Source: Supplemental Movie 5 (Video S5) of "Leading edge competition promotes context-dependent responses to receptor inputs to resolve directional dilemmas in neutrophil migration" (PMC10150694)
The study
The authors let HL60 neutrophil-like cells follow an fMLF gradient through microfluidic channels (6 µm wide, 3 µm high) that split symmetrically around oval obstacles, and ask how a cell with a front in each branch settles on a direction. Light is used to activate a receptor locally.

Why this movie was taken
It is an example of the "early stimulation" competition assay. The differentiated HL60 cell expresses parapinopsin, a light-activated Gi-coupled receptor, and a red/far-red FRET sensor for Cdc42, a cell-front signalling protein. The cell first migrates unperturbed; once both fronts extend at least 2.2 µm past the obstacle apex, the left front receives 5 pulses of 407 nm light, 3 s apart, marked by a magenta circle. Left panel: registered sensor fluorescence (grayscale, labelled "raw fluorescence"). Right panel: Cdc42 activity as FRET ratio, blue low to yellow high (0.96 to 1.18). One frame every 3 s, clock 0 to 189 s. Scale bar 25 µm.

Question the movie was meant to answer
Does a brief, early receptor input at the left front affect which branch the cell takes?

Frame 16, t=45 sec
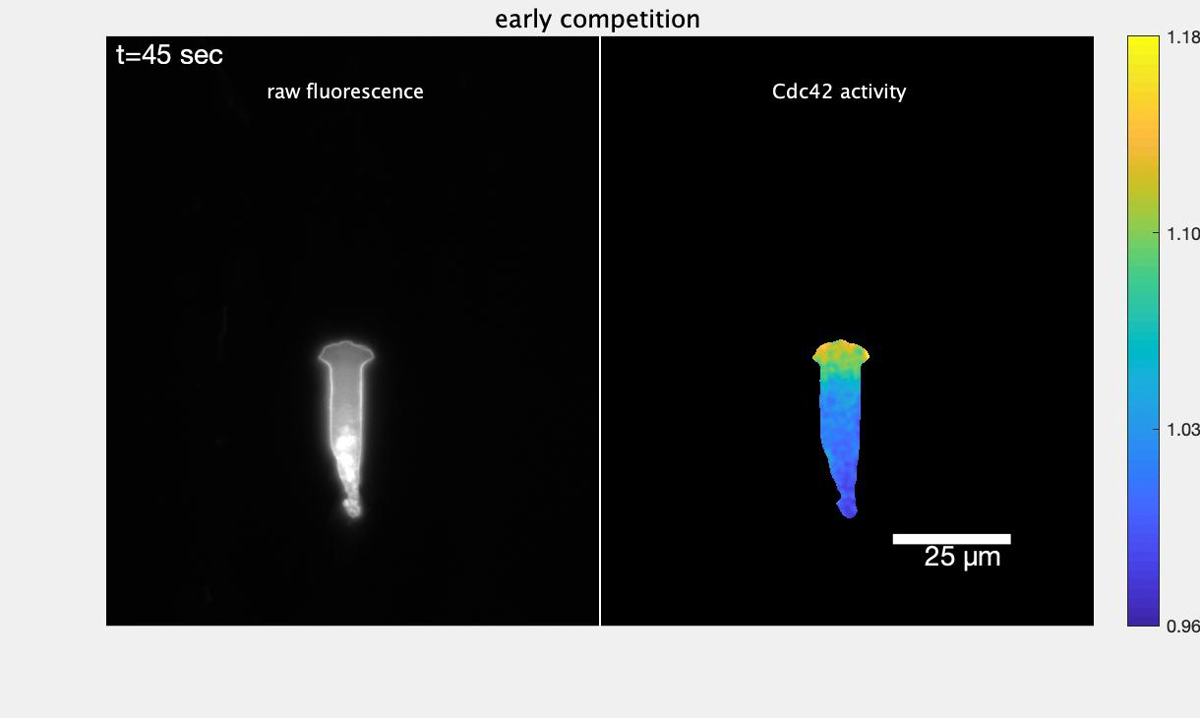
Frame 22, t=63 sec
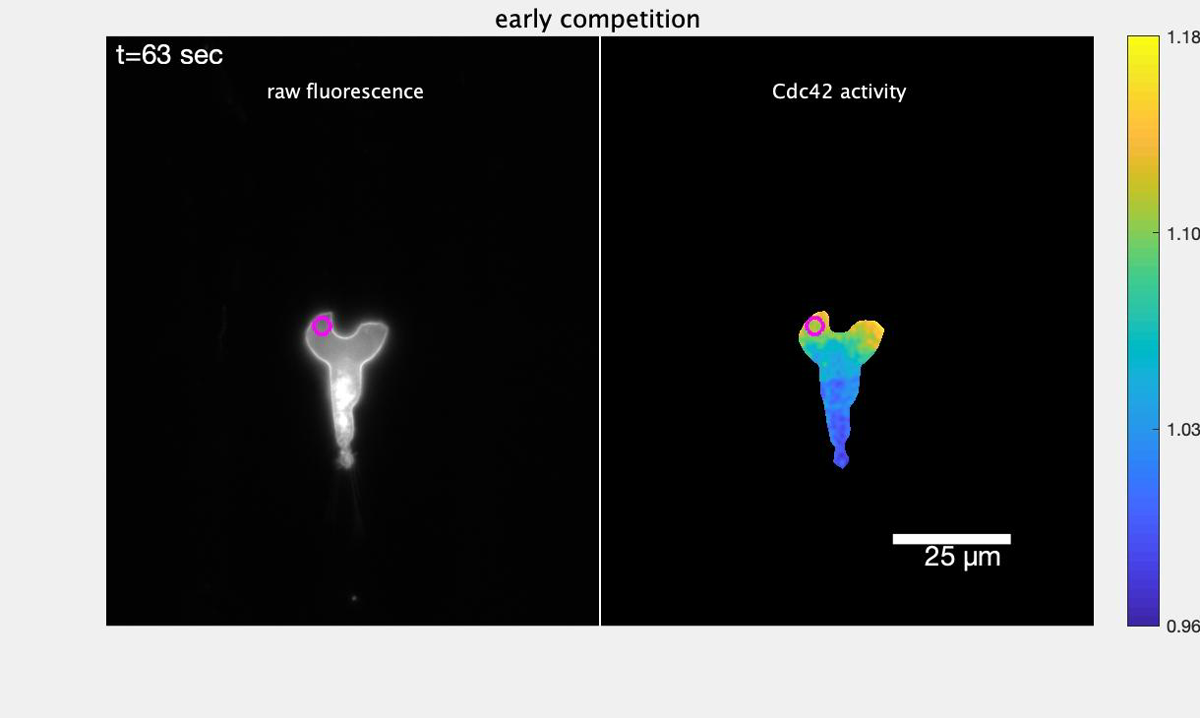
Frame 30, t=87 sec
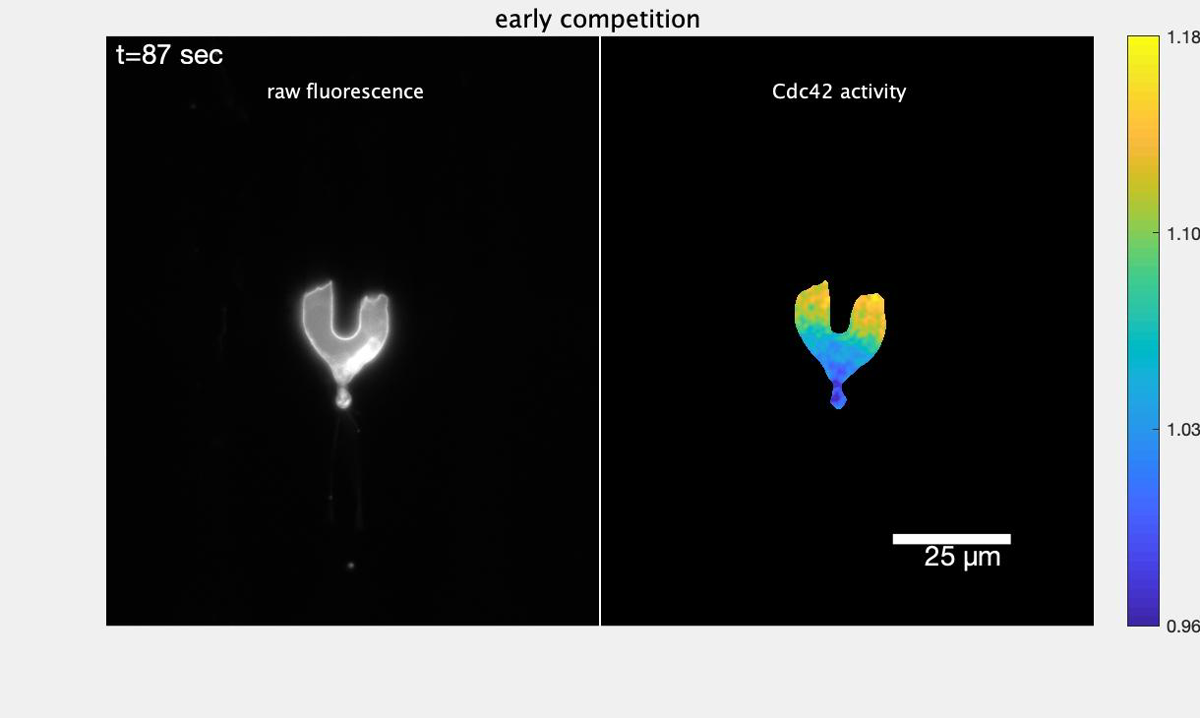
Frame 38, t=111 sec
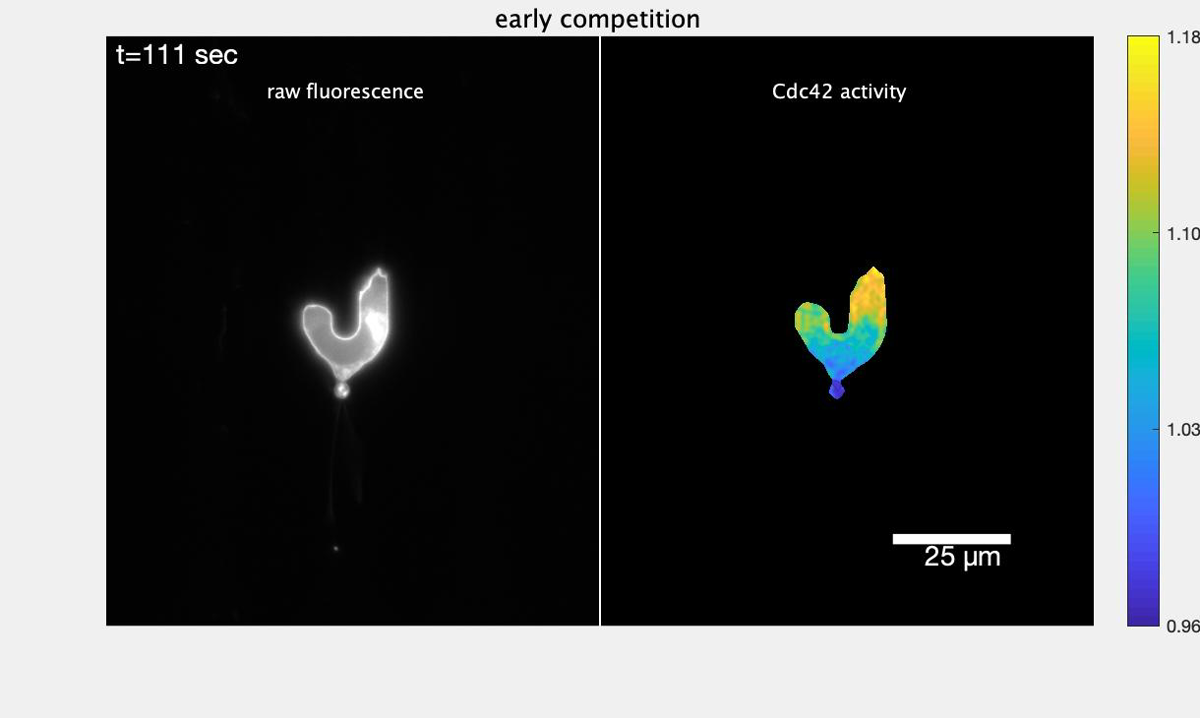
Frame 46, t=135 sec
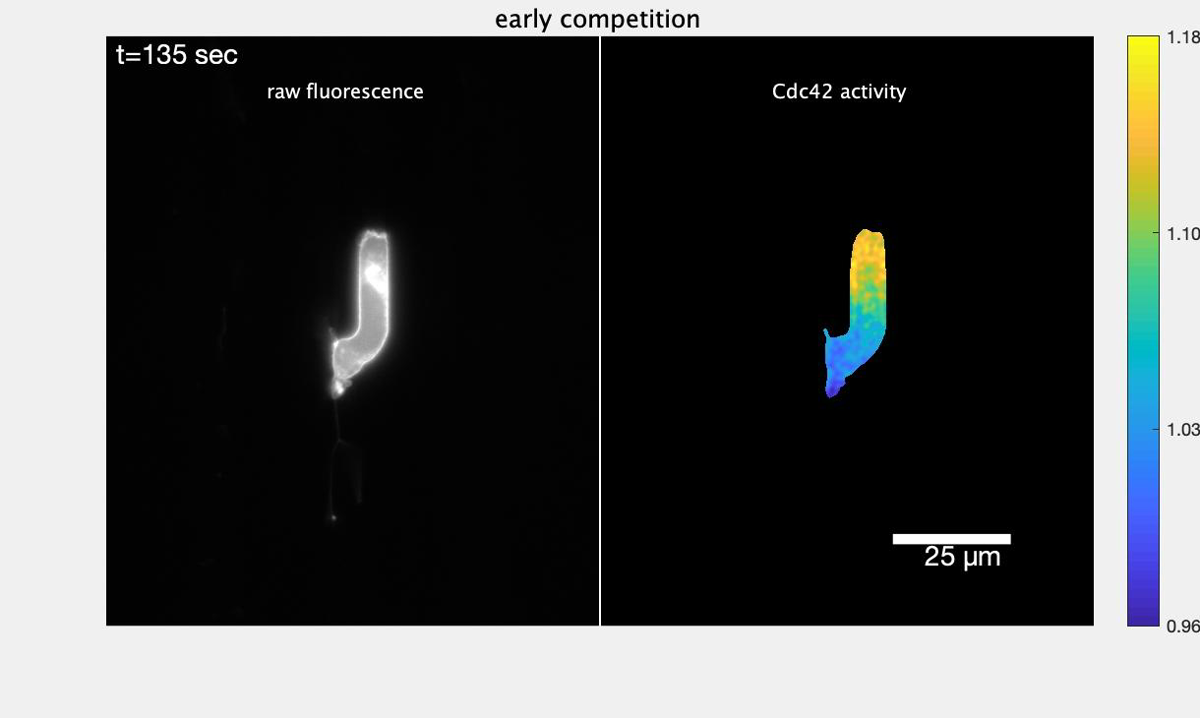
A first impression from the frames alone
Both fronts stop while Cdc42 is near its maximum in both, just before the decision. Seen: from 87 to 96 s Cdc42 activity is strong in both arms and reaches toward the bottom of the notch between them, yet both tips nearly stop and the uropod almost stops too. Within one or two frames the left arm loses activity and the right restarts. The usual expectation is that more front signalling gives more protrusion, and that rival fronts suppress each other; here both are high together and neither grows. Inference: tension, or exhaustion of material drawn from the rear, may hold both back, so the decision may be a mechanical release rather than loss of receptor signalling.

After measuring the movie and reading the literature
Both fronts briefly stall as the rear stops
In one of six movies examined, a migrating neutrophil-like cell split around an obstacle stopped advancing in both branches for about 6-9 seconds, as its rear stopped following and its front signal covered an unusually large area; it then moved on as one arm grew while the other shrank.

First, the limits. The joint stall is seen in 1 of 6 movies, its cause was not tested, and other movies contradict a general version of the claim. Figure 3, which shows this assay, was not opened.

When the cell meets the obstacle it pours its body into two arms. Until 87 s both arms lengthen at about 0.25 um/s while the rear follows at 0.52 um/s. Then, for two or three frames (90-96 s), both tips essentially stop, and the rear slows fivefold in the same frames. The left front had been slowing for 20 s; the right braked more abruptly. The stall is real.

The Cdc42 part needs correction. Tip ratios (1.12-1.15) are below those of the unsplit front (1.15-1.16). What peaks is extent: area above 1.10 triples from 36 um2 at frame 25 to 117 at frame 33 and fills at least 88% of each arm, while the uropod stays flat. Left retreat starts at frames 32-33; left Cdc42 falls clearly below right at 34-37. Loss of Cdc42 does not visibly precede the stall here, within noise. In three other Cdc42 movies (S6, S8, S9) the loser was already lower before it retreated, against a general mechanical release.

For this cell the simplest reading is a material budget. Projected area is nearly constant, so arms grow jointly only while the rear advances. After the rear stops, total arm area stays at 135-139 um2 for ten frames while the right gains 46 and the left loses 43 um2. A uropod with trailing fibres remains behind, but the fibres were present while the rear moved. Because area is conserved, simultaneous stopping is partly a kinematic identity and cannot reveal cause. Tension was not measured.

The full pause does not repeat (0 of 5): the winner fell to 0.52 of earlier speed in S4, 0.60 in S9, 0.75 in S8, and not in S6 or S1. Arm-area maximum coincides with rear arrest in 4 of 6 movies; in S4 and S6 arms kept growing after the rear stopped. Near-equal exchange holds in 2 of 6.

The paper's averages show a winner that never stops and Cdc42 declining in both fronts, so this event is atypical. The paper already proposes that stretching limits both fronts, and tension-limited actin and elastic competition between arms are published. What remains is one short event: a new case of a known kind. The missing test is to align many cells to rear arrest and measure Cdc42 extent and both tip speeds there.

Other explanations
1. Membrane or cortical tension holds both fronts (the paper's model), about 0.25 as a cause separate from supply. FOR: established in neutrophils; stretching slightly precedes Cdc42 divergence in the paper's averages. AGAINST: in this cell area fell slightly and the high-Cdc42 area grew, whereas the averages show Cdc42 weakening in both fronts. Tension acting downstream of Cdc42 is untested.
2. Ordinary fluctuation, about 0.15. FOR: 2-3 frames, one cell, 0 of 5 repeats; the same cell nearly stops again around frames 46-54. AGAINST: both tips and the rear change together.
3. Delayed effect of the light pulses (from 63 s, frames 22 on), about 0.07. FOR: high-Cdc42 area rises after frame 26. AGAINST: it rises on the unlit side too; the paper finds early stimulation does not bias direction. No unstimulated Cdc42 movie was available to compare the spread.
4. Artefact, under 0.03 for the stall. AGAINST: the tips move oppositely afterward, saturation is negligible, uropod ratio is flat. Frame-wide ratio noise does limit the Cdc42 timing.
5. Signalling comes first: loser Cdc42 falls before retraction. AGAINST in this cell (order within noise). FOR in three of four other Cdc42 movies: the loser was already lower before retreating in S6 (1.057/1.055 vs 1.083/1.095, frames 65-66), S8 (1.101 vs 1.127, frame 13) and S9 (1.101 vs 1.119, frame 19). In S4 gap and retreat are simultaneous. This speaks against a general 'mechanical release'.

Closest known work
PMC10150694 (source; opened), nearest: same assay; mechanical coupling between fronts, late decision, Cdc42 level not equal to movement. Differs: its averages show no winner stop and a declining Cdc42. Left as new: only this single 2-3-frame joint stall with spreading high Cdc42.
PMC4900667 (opened by passages): membrane tension limits neutrophil actin assembly; simulated sites compete through shared tension. No bifurcation or pause in passages read.
PMC12757058 (opened by passages): branched macrophages and endothelial cells; arms coupled by whole-cell elasticity compete by seesaw oscillations. Same reciprocal exchange; adhesive cells.
PMC7265309 (opened by passages): dendritic cells in Y-channels extend arms symmetrically, then retract one by a microtubule-Lfc-myosin route.
PMC8942371 (search abstract only): Rac1 nadirs at maximal edge velocity, so GTPase level and speed can be out of phase.
PMC13279283 (search abstract only): Rac protrusion raises tension and activates Rho at the opposite side.

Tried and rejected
General pause: rejected (0 of 5; Fig 4B). General fixed arm-area budget: rejected (S4 and S6 arms grew after rear arrest; gain/loss near 1 in 2 of 6: this cell 1.12, S1 about 1.13; S4 0.67, S6 0.67, S8 1.88, S9 -0.38 because both arms withdrew and the rear re-extended). Tip Cdc42 maximum: rejected (highest before contact). Retreat always preceding Cdc42 loss: rejected (loser lower first in S6, S8, S9). Uniform ratio offset and saturation: rejected. First scale estimate was wrong and all lengths were redone; a first apex finder failed and was replaced; in S4 the rear position jumps when the tail drops out of the mask. Not run: many-cell alignment to rear arrest, tension or reservoir perturbation, high-Cdc42 extent in other movies, opening Fig 3.

